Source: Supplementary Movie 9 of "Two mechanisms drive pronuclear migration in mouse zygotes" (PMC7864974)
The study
The authors inject unfertilized mouse eggs with mRNAs for fluorescent markers, fertilize them in vitro, film the zygotes from around pronuclear formation towards the first mitosis, and test what the cytoskeleton contributes to the movement of the male and female pronuclei.

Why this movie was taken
It compares two live zygotes. Top, control, overexpressing SNAP tag alone; bottom, overexpressing SNAP-Spire2. Spire2 is an actin nucleation factor. Magenta is H2B-mCherry (DNA); white is MyrGFP (cell surface). Neither Spire2 nor actin is shown. For such recordings the paper displays DNA as a maximum projection through the cell and the surface as one equatorial section. The small body attached to each zygote is a polar body, which also contains DNA; male and female DNA are not labelled in the frames. The printed clock is in hours relative to pronuclear formation (0 h), from -0.50 to 10.25 h, about 15 min per frame. Scale bar 10 µm.

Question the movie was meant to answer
Does raising the level of Spire2 change how the pronuclei move, and if so, how and when?

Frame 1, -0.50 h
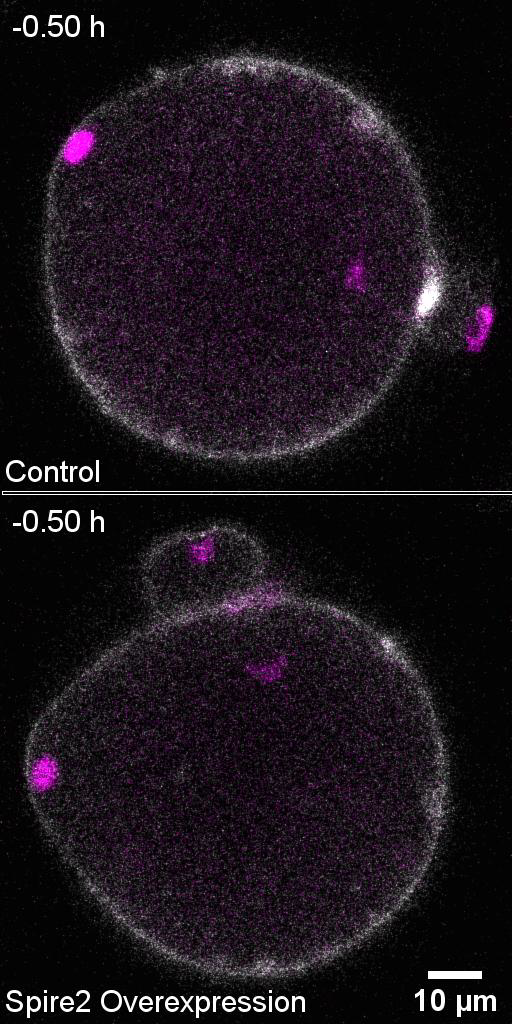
Each zygote has just combined two sets of chromosomes that start apart and must reach the cell interior before the first mitosis. Normally, each set decondenses inside a new nuclear envelope to become a pronucleus, and both pronuclei migrate inward, drawing on actin and on microtubule-based transport by dynein. In mouse oocytes, Spire proteins work with formin-2 to nucleate actin filaments (PMC3128265), largely on Rab11a-positive vesicles, so extra Spire2 may strengthen any step limited by actin assembly. That is the test here, though actin itself is unseen.

Neither zygote yet has a rounded pronucleus, half an hour before the reference point. H2B-mCherry marks a compact, bright mass at the cortex, probably sperm chromatin, and a dimmer, irregular mass roughly 13 µm below the surface near the polar body, probably the maternal chromosomes left after meiosis II. The presumed sperm entered almost opposite the polar body in the control but only about a quarter turn away from it in the Spire2 zygote, so the parental sets start about 57 and 46 µm apart. The Spire2 zygote protrudes around its presumed paternal DNA, as expected of a fertilization cone; the control's DNA also abuts the membrane, with little protrusion in this section. The presumed paternal DNA lies 36-37 µm from the cell centre in both cells and the maternal set about 22 µm, so distance to the centre can be compared fairly, while closeness of the two pronuclei cannot.

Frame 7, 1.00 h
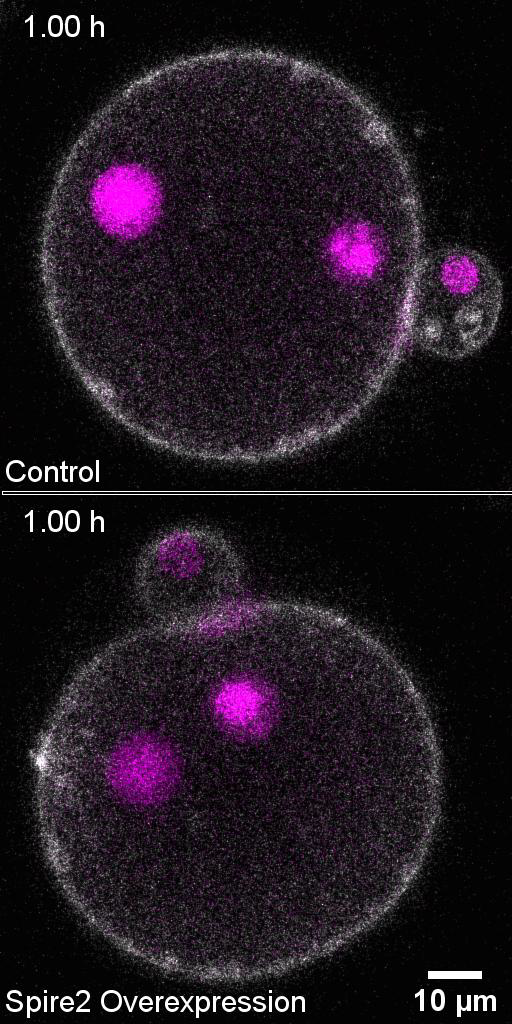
Both zygotes now have two rounded pronuclei, and the presumed male pronucleus has left the cortex as its fertilization cone flattens. In the Spire2 zygote the cone swells at -0.25 h, then shrinks and has gone by 0.50 h; the control's shallower bulge persists to 0.25 h. Both males take their largest step between 0.25 and 0.50 h, about 7 µm in the Spire2 zygote and 8-9 µm in the control, and both then lie 26 µm from the cell centre. Extra Spire2 therefore does not visibly enlarge the departure itself. Flattening probably pushes the pronucleus inward with local actin assembly: in other zygotes from this study, one male makes the jump in nocodazole, whereas one with dominant-negative Rab11a does not.

The difference comes afterwards. The Spire2 male keeps moving at about 4 µm per 15-min step and reaches 18 µm off-centre at 1.00 h, while the control's slows to about 2 µm per step and reaches 22 µm, like three other control zygotes in the study (21-23 µm). This fits extra Spire2 prolonging inward movement. The Spire2 female also advances by about 6 µm while the control's makes little net progress, but females in other controls vary as much.

Chromatin decondensation expands both male pronuclei from about 6 to 13-14 µm; the dimming in the Spire2 male fits dilution of H2B-mCherry.

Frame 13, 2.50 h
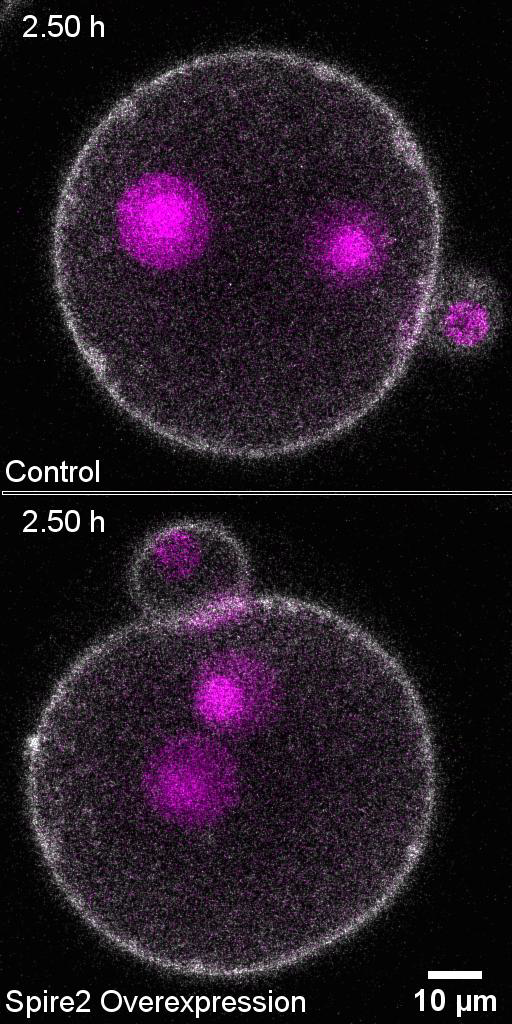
Both male pronuclei keep moving inward with their cones gone, and the Spire2 male widens its lead from about 4 to 9 µm. It closes from 18 to about 8 µm from the cell centre, at roughly 2 µm per step until 2.00 h and more slowly afterwards, while the control male goes from 22 to about 17 µm at roughly 1 µm per step. At 2.00 h it is 9 µm off-centre, against 18 µm here and 17-19 µm in three other control zygotes of the study, one of which had a similar sperm entry site. The clearest difference in this pair is therefore faster and longer male movement after it leaves the cortex. The usual slow drift fits dynein-based transport along microtubules, and in the same study a nocodazole-treated male stalls near 20 µm. The Spire2 male's extra speed may add a continued actin push from the cortex behind it, though neither is visible here.

The females do not follow the same pattern. The control's moves in by about 4-5 µm, mostly between 1.25 and 1.75 h, then stalls near 18 µm. The Spire2 female stays at 15-17 µm, so extra Spire2 is not speeding every pronucleus throughout. The Spire2 pair is now about 18 µm apart centre to centre, almost touching in projection, against about 34 µm in the control, but part of that gap comes from the different sperm entry sites.

All four pronuclei keep swelling, to roughly 15-18 µm, with dimmer nucleoplasm around brighter chromatin, consistent with nuclear import and further decondensation.

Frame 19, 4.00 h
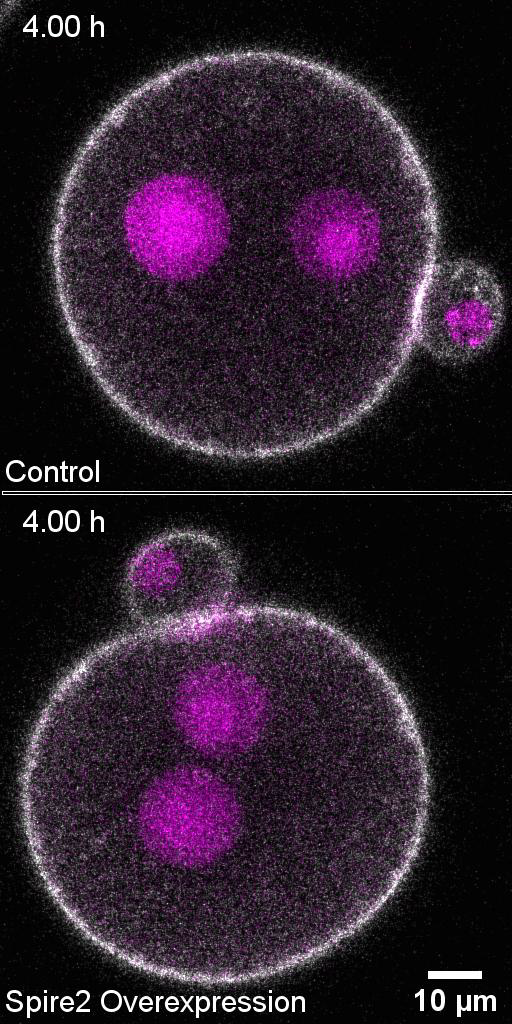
The Spire2 male stops approaching the cell centre and turns aside, while the control pronuclei still converge. It comes within about 7 µm of the centre at 2.75-3.00 h and then shifts about 5 µm farther from the polar-body side, passing the level of the centre to end 8 µm off-centre. This may be the start of an overshoot: in two other zygotes of the study overexpressing EGFP-Spire2, pronuclei cross to the far side of the cell. Here the drift is sideways to the male's original path, so that reading is a guess. The female edges about 1-2 µm inward, so the midpoint between the two moves from roughly 10 to 7 µm off-centre. Their edges stay close while their centres separate from about 18 to 21 µm. Swelling, mutual pushing or shared cytoskeletal forces could all contribute.

The control pronuclei are still approaching separately: the male goes from 17 to 14 µm from the centre and the female from 19 to about 17 µm, leaving them 30 µm apart. The Spire2 lead therefore reflects movement before 2.50 h, not faster centring now.

Decondensation continues as pronuclei reach about 17-20 µm. The Spire2 female's dense H2B-mCherry focus gradually spreads, while the control female keeps a clearer bright core.

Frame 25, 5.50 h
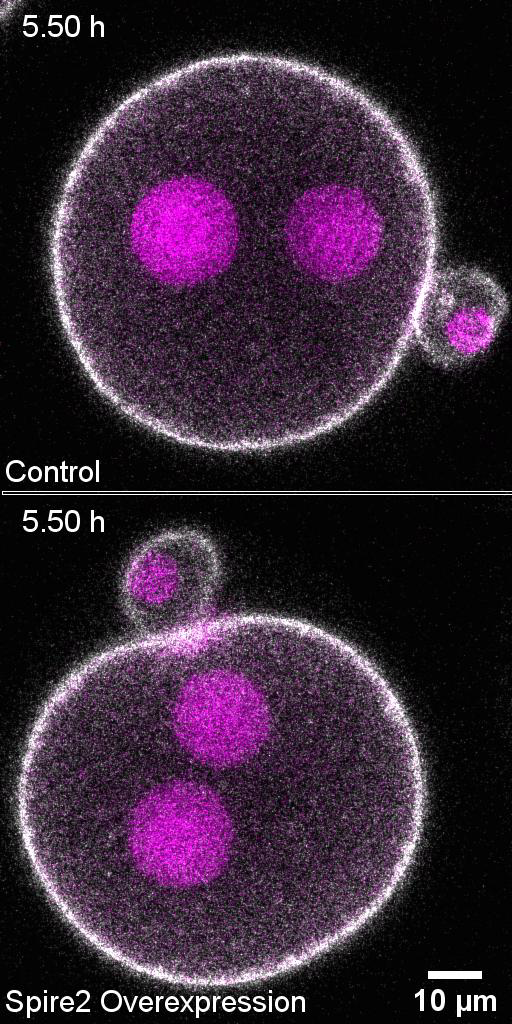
Both zygotes are in a slow repositioning phase, and the extra Spire2 gives no continuing advantage in speed. The control male creeps from about 14 to 12 µm from the cell centre while its female holds near 17 µm, so the pair closes only from 30 to 28 µm apart.

The Spire2 male instead drifts to nearly 10 µm off-centre, away from the polar-body side, while the female moves inward by under 1 µm. Their midpoint still comes closer to the centre, from about 7 to 6 µm, as their separation widens from 21 to 23 µm. Growth in radius accounts for only part of that widening and the edges do not touch, which weakens mutual pushing as the explanation. Separate cytoskeletal pulls or cytoplasmic flow are possible.

Maternal chromatin becomes more uniform: H2B-mCherry loses its dense core in the Spire2 female by about 4.75 h and in the control by about 5.25 h. The Spire2 pronuclei also brighten while swelling slightly, probably as they import more H2B-mCherry.

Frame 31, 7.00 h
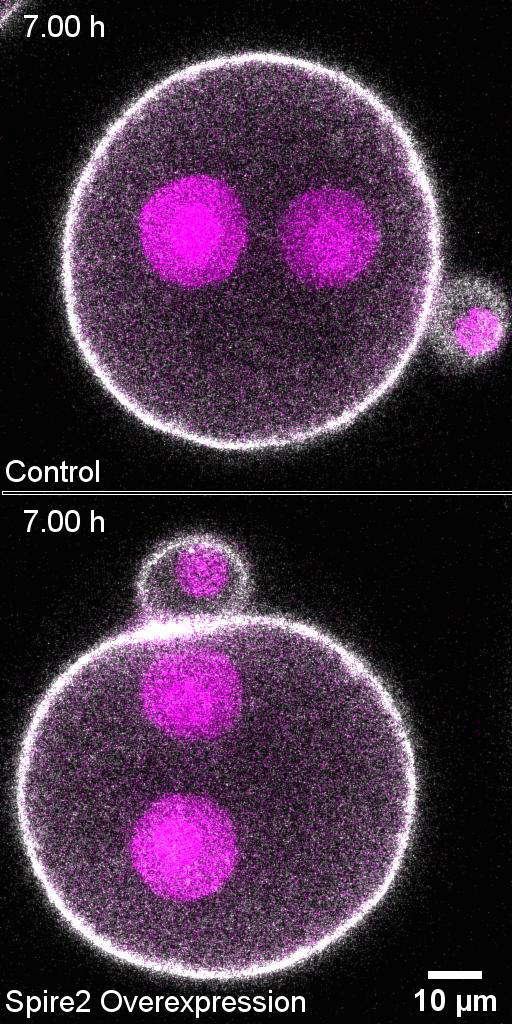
The Spire2 pronuclei are now moving apart, so extra Spire2 is not improving their centring. Their separation grows from about 23 to 29 µm, mainly between 5.75 and 6.50 h. The female backs up from about 15 to 19.5 µm from the cell centre, approaching the cortex beside the polar body, while the male drifts from 10 to 11.5 µm on the other side of the centre.

The control pair still closes slowly, from 28 to 25 µm: the female comes in from 17 to about 14.5 µm while the male stays near 12 µm. The Spire2 male's early lead has therefore gone. That need not mean Spire2 stopped acting: excess actin-driven force could also carry pronuclei past the centre or hold them off it, as in the overshooting zygotes elsewhere in the study.

Cortical pulling or cytoplasmic flow could separate the Spire2 pronuclei too. However, the polar body's DNA shifts about 9 µm and the line joining the pronuclei turns by about 15°, so cell or polar-body rotation may expose some distance previously hidden in depth.

The Spire2 female's chromatin, nearly uniform at 5.50 h, becomes slightly brighter toward its middle again, as H2B-mCherry continues to accumulate.

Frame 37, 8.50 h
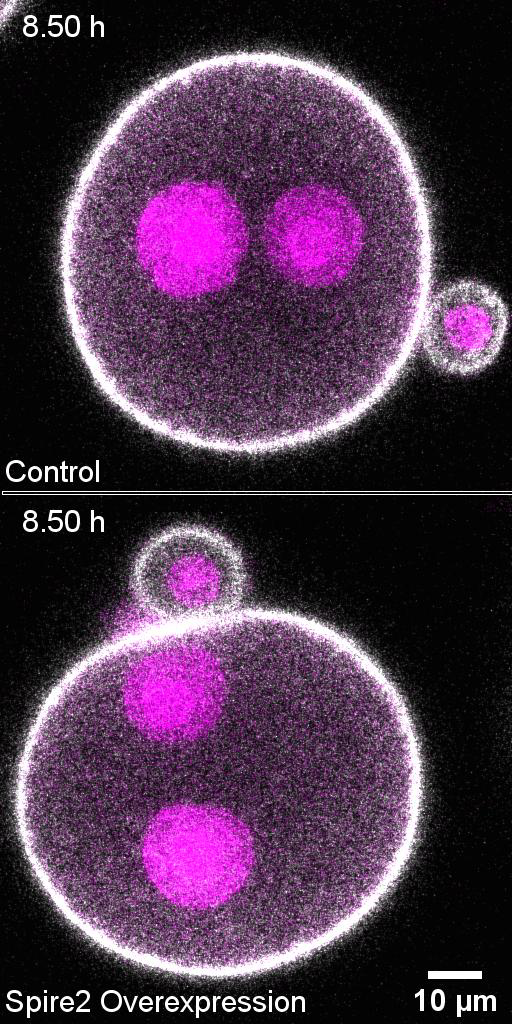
The two zygotes still diverge, but slowly: control pronuclei keep converging, while the Spire2 pair stays apart. The control female comes in from about 14.5 to 13 µm from the cell centre and the male from 12 to 10.5 µm. Separation falls from about 26 to 23 µm and the gap between their envelopes roughly halves, to 3 µm. This fits continued slow, probably dynein-driven, transport. However, the polar body's membrane comes into focus, so slight rotation may contribute.

In the Spire2 zygote, separation creeps from about 29 to 31 µm, mostly before 7.75 h, and then fluctuates. The male drifts to about 12.5 µm off-centre and the female stays near 20 µm, close to the polar-body cortex. The polar body barely shifts now, so rotation explains this persistence less well. Cortical tethering, or excess actin altering flow, could hold them apart, but one cell cannot tie this to Spire2.

All four pronuclei keep rounded outlines without condensed chromosomes, so neither zygote has visibly entered mitosis.

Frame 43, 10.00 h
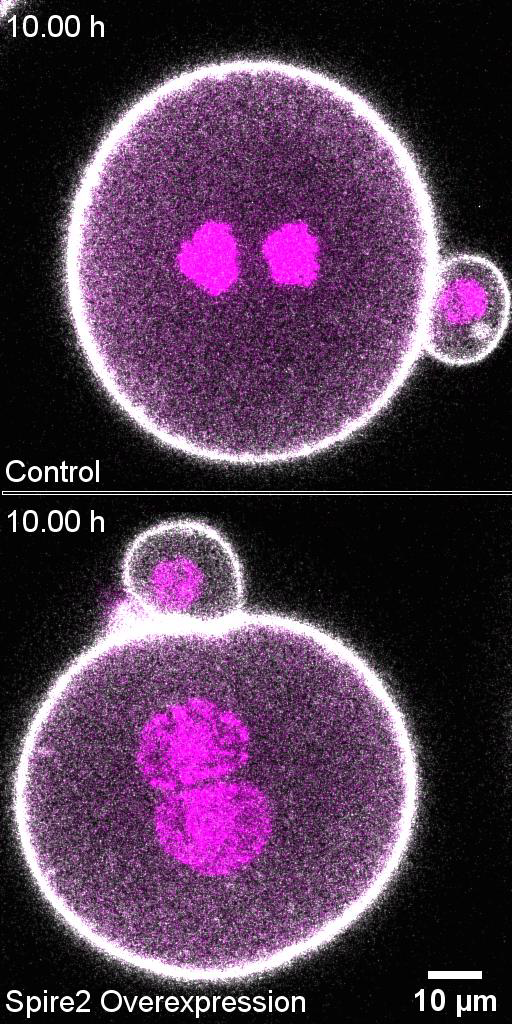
Both zygotes now bring the parental genomes together as they enter mitosis. In the Spire2 zygote the apparent hold on the pronuclei gives way: separation stays near 31 µm until 9.25 h, then falls to about 26, 18 and 15 µm in successive steps. Both pronuclei move inward, leaving their midpoint about 3 µm from the cell centre. The 8.50 h tethering or flow idea therefore needs a reversible constraint. Microtubule forces probably drive this, perhaps as cell-cycle changes relax the constraint. With so little polar-body shift, rotation explains it poorly, although the pronuclei may partly overlap in depth.

In the control, pronuclear edges meet by about 9.50-9.75 h and chromatin condenses into threads. By 10.00 h, compact chromosome masses and brighter cytoplasmic H2B-mCherry indicate nuclear envelope breakdown. The parental sets remain distinct, about 15 µm apart around the centre.

The Spire2 pronuclei condense too, the female's visibly first, but keep their outlines. Despite different routes, both pairs end near the centre, so Spire2's clearest possible effect remains early male movement.

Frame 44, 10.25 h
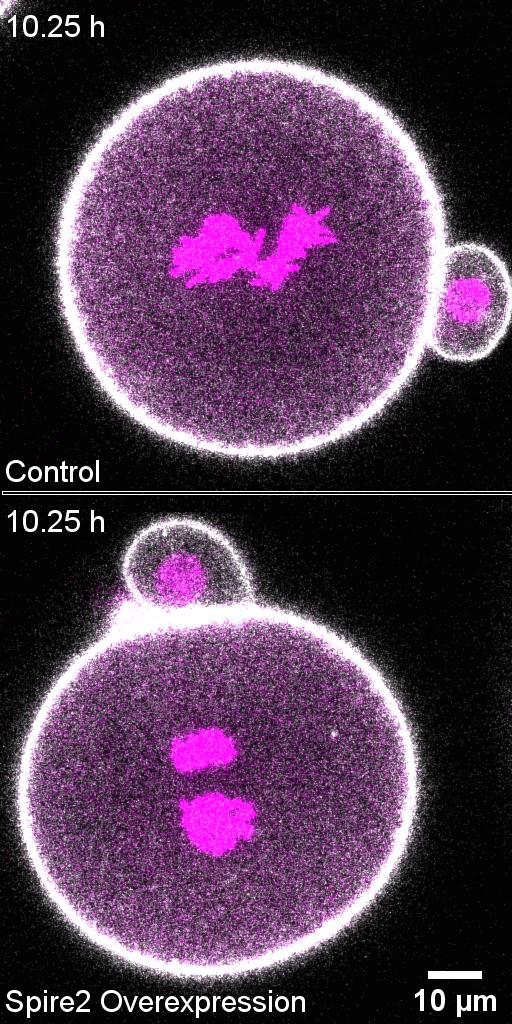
Both zygotes are now in mitosis, which ends pronuclear migration. In the Spire2 zygote the nuclear envelopes break down during this interval: the two pronuclei, each about 21 µm wide, give way to compact chromosome masses about 12-14 µm long, and freed H2B-mCherry brightens the cytoplasm. The masses remain about 14 µm apart, so the fast approach stopped before or around breakdown. Breakdown comes one frame after the control's, a lag too small to assign to Spire2.

In the control, the chromosome sets loosen into projecting arms and touch in projection, though two clusters can still be told apart. This suggests prometaphase, with spindle microtubules probably engaging the chromosomes. In other work, mouse zygotes first build a separate spindle around each parental genome, which would fit, but tubulin is unseen here.

Both sets straddle a point about 2 µm from their cell's centre. In this single pair, extra Spire2 coincides with greater early inward movement, mostly of the male, but not with better final centring.

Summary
A zygote must bring two separate genomes together before its first division. At -0.50 h both presumed male chromatin masses lie at the cortex, 36-37 µm from the cell centre, and the maternal sets lie near the polar body. Each male leaves the cortex as its fertilization cone flattens, with one jump of 7-9 µm between 0.25 and 0.50 h that leaves both at 26 µm. The control male then drifts at about 2, later 1 µm per 15 min; the Spire2 male keeps to about 4, then 2 µm. This fits a push from the cortex followed by slower transport, probably by dynein on microtubules, although neither actin nor microtubules are visible.

All pronuclei swell to about 20 µm as chromatin decondenses, and the maternal dense cores disperse around 5 h. The control pair converges gradually, from 34 µm apart at 2.50 h to 23 µm at 8.50 h, and meets by 9.50-9.75 h. The Spire2 pair comes within 18 µm by 2.50 h, separates to about 31 µm by 9 h, then closes to 15 µm by 10.00 h. Envelope breakdown is visible at 10.00 h in the control and 10.25 h in the Spire2 zygote.

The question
Partly. The movie suggests that extra Spire2 prolongs and speeds the male's inward run after it leaves the cortex, rather than enlarging the departure itself. Both males are 26 µm off-centre at 0.50 h; the Spire2 male is then at 18 µm by 1.00 h and 8 µm by 2.50 h, against 22 and 17 µm in the control. At 2.00 h it is 9 µm off-centre, while the control and three other control zygotes from the study lie at 17-19 µm. The female's early advance of about 6 µm is not clearly unusual. The male stops nearing the centre by about 3 h and drifts aside; by 7.00-8.50 h the advantage is gone, and final centring at 10.25 h is no better. The later drift could be overshoot, since pronuclei cross the cell centre in two other Spire2-overexpressing zygotes of the study. With one cell per condition here, different sperm entry sites and cones, flattened depth and no view of Spire2 or actin, the movie cannot establish cause.

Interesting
1. The Spire2 pronuclei separate after coming close (5.75-6.50 h), then converge by about 16 µm between 9.25 and 10.00 h. A reversible constraint, such as cortical tethering or actin-dependent flow, might be released near mitotic entry; in other work the zygote's cytoplasmic actin meshwork is dismantled around envelope breakdown, and untreated pronuclei can still be 30 µm apart at the end of migration (PMC4725770). So wide separation alone does not show a Spire2 effect. The late approach is clear; the cause is a guess, and rotation may exaggerate the separation. Test: 3D tracking with actin and microtubule markers in many zygotes, with acute actin or dynein inhibition at 9 h.

2. Parental chromosome sets remain distinguishable after envelope breakdown, about 13-15 µm apart when first compact. This fits separate spindles assembling around each genome, as reported in mouse zygotes (PMC8563290). Confidence is moderate. Test: image tubulin and kinetochores through anaphase, asking whether separation at breakdown predicts segregation errors.

3. Maternal chromatin keeps a dense H2B-mCherry core until about 4.75-5.25 h; the Spire2 female brightens centrally again from about 7 h and visibly condenses before its male partner. Different packaging histories could set different remodelling schedules. Confidence is low to moderate, since projection, H2B import and bright signal affect the reading. Test: parental chromatin marks, a second DNA dye and parthenogenetic embryos.

